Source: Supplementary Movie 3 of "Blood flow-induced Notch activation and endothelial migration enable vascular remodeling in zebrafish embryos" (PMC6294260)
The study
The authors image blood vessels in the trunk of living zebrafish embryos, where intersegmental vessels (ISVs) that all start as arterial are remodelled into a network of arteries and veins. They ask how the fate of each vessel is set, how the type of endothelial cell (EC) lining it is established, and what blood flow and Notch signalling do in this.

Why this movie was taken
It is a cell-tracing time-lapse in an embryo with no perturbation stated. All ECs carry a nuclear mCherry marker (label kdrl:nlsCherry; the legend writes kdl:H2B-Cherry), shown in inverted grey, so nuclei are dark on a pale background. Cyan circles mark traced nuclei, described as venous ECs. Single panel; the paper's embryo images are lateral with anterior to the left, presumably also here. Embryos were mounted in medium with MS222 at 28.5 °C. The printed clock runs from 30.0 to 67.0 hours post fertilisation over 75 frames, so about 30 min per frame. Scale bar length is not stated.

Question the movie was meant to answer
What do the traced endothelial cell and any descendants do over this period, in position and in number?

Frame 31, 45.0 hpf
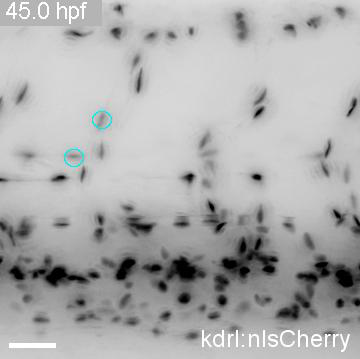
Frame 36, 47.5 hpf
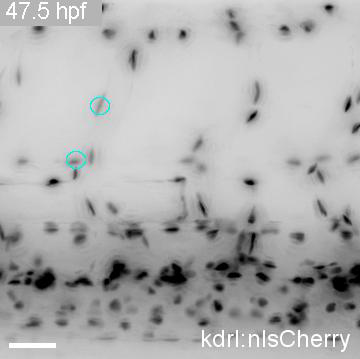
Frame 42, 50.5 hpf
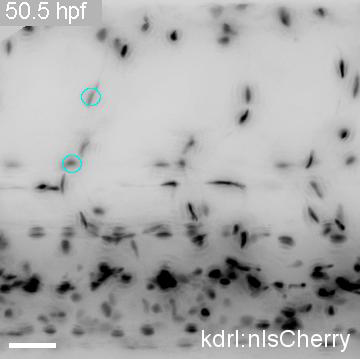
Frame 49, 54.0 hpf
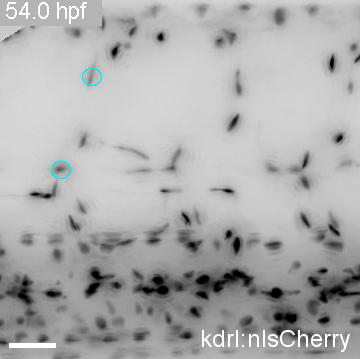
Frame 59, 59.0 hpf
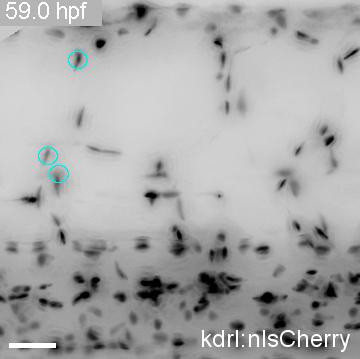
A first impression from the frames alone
The same vertical path seems to be used twice, first downward and then upward about 8 h later. Seen: at 46.0-47.5 hpf a strand hooks ventrally from a myoseptal cell and reaches the aortic roof with a bent foot. By 49.0 only its lower part remains, and it then vanishes. At 54.0-55.0 a curved nucleus or process lifts off the aortic roof nearby, at 56.0 an L-shaped strand again spans roof to myoseptum, and by 57.0 the signal hangs from the myoseptal end, with a pale upright nucleus below it afterwards. Inference: one cell may descend, lie along the aortic roof, then climb back, or two cells may reuse one guidance track. The earlier notes treated only the first strand, as retraction or separation. Known: parachordal precursors descend along arterial ISVs to form the thoracic duct, generally later than the first event.

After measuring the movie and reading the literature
One vertical track, used up, down, up, down
In one live zebrafish embryo, nuclei of vessel-lining cells passed along one narrow line between the main artery's roof and the mid-body line four times in 25 hours, up, down, up and down, but whether any single cell made a return trip is not known.

What could not be tested comes first: whether any one cell made a return trip, whether all passages lie at one depth, and what the corridor is made of. The movie has nuclei only, in projection, every 30 minutes.

What is seen: beside the intersegmental vessel next posterior to the traced one, a narrow line joins the aortic roof to the horizontal myoseptum. The first reader saw it used twice. Registered on a stable roof nucleus, the movie shows four passages, alternating: up at 36.5-38 hpf, down at 46-49.5, up at 53.5-57, down at 60.5-61.5. They lie 8-13 pixels from the anchor. Nuclear signal rises with arrivals and falls with departures, and the bodies look like discrete nuclei. This is one track in one embryo. A second track has three passages, all upward, so two-way traffic is found on one of two.

Against a clean story, the first descent wavers: the strand is low at 48, higher at 48.5-49 and low again at 49.5 hpf. The first ascender carried more signal than the first descender took away, and clipping limits such sums.

The likely setting is the lympho-venous sprout. The first passage has its timing and look. In Supplementary Movie 11 an actin label shows such a sprout reaching the myoseptum, spreading into a T and keeping a stalk to about 42 hpf. That stalk is faint at the end and the movie stops before the age of any descent here, so a corridor lasting to 61 hpf is inference. An axon or mural cell could guide the cells equally well.

Does one cell shuttle? None is shown to. For the reader's pair, a thin nucleus was already coming along the roof before the descender landed, and both are visible at 48-49.5 hpf; the later climber may be either. In the later pair, a ventral spike persists on the myoseptal blob from arrival to descent, but another nucleus joined the blob meanwhile. After landing, a nucleus moves anteriorly along the roof. A series of separate, ordinary migrations along one route explains everything measured.

The paper does not report it: its stills of this movie mark only the venous lineage. The nearest known work is PMC9042226, where lymphatic cells leave the myoseptum dorsally or ventrally about ten hours after arrival. What remains new is the alternation on one line. Sprouts turning back are described in mutants (PMC6516831; PMC8205915). Published videos were not searched. Photoconverting the myoseptal cell at 57 hpf would settle identity.

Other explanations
1. Ordinary events, separately: sprout ascent, ventral departure of parachordal cells, a late sprout, another ventral departure, all following one anatomical route with no cell reversing. About 45%; not excluded by anything measured, and compatible with the re-use itself. Evidence for: each kind of passage is known (PMC9042226) and two nuclei coexist at frames 37-40.
2. Non-EC guide (motor axon, mural cell, matrix) rather than a persisting stalk: about 30%. For: fixed position; track 2. Against: nothing labels it.
3. Two depths or left-right overlap in projection: about 12%. Against: strand and roof nucleus look continuous at 36-37 and 53. Not excludable without z.
4. Processes, not nuclei: about 5%; signal changes with arrivals and departures, though not one-for-one.
5. Phagocytes with ingested label: about 5%.
6. Drift, splice or reversed frames: under 2% (smooth anchor).
(1 and 2 can both be true; they answer different questions.)

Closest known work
Nearest: PMC9042226 (passages opened). Parachordal LECs reach HM, then after about 10 h leave dorsally or ventrally, mostly along arterial ISVs. Same: ascent, later ventral departure, and an interval of about 9 h here. Left as new: alternating traffic on one line, with a second ascent between two descents, in 1 track.
PMC6516831 (passages opened): nuclear-label time-lapse 32-65 hpf; sprouts retracting or turning ventrally are described as abnormal in MZyap1 mutants. Here no perturbation is stated.
PMC8205915 (passages opened): grb2b mutant sprouts retract to the PCV; PLs later go ventrally or dorsally.
PMC6737902 (passages opened): secondary sprouts connect, disconnect and form PLs; PLs sometimes emerge late from a vein.
Seen in search results only: PMC2956630, PMC3590145, PMC11128278, PMC10900589, PMC7904002. Supplementary videos of these papers were not viewed and could contain the same behaviour.

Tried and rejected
- One cell descending then climbing as a continuous track: unproven, two nuclei coexist at frames 37-40.
- Nuclear bookkeeping by integrated signal: rough only; HM pixels clip, and the first ascent and first descent do not balance.
- Strand x at frames 24-56 sometimes jumps to dx 19, the neighbouring ISV edge; those values were discarded.
- Alternation as a rule: rejected, track 2 is 3 of 3 upward.
- Movies 1, 4, 9, 10 and 11 as tests of return: wrong label or time window.

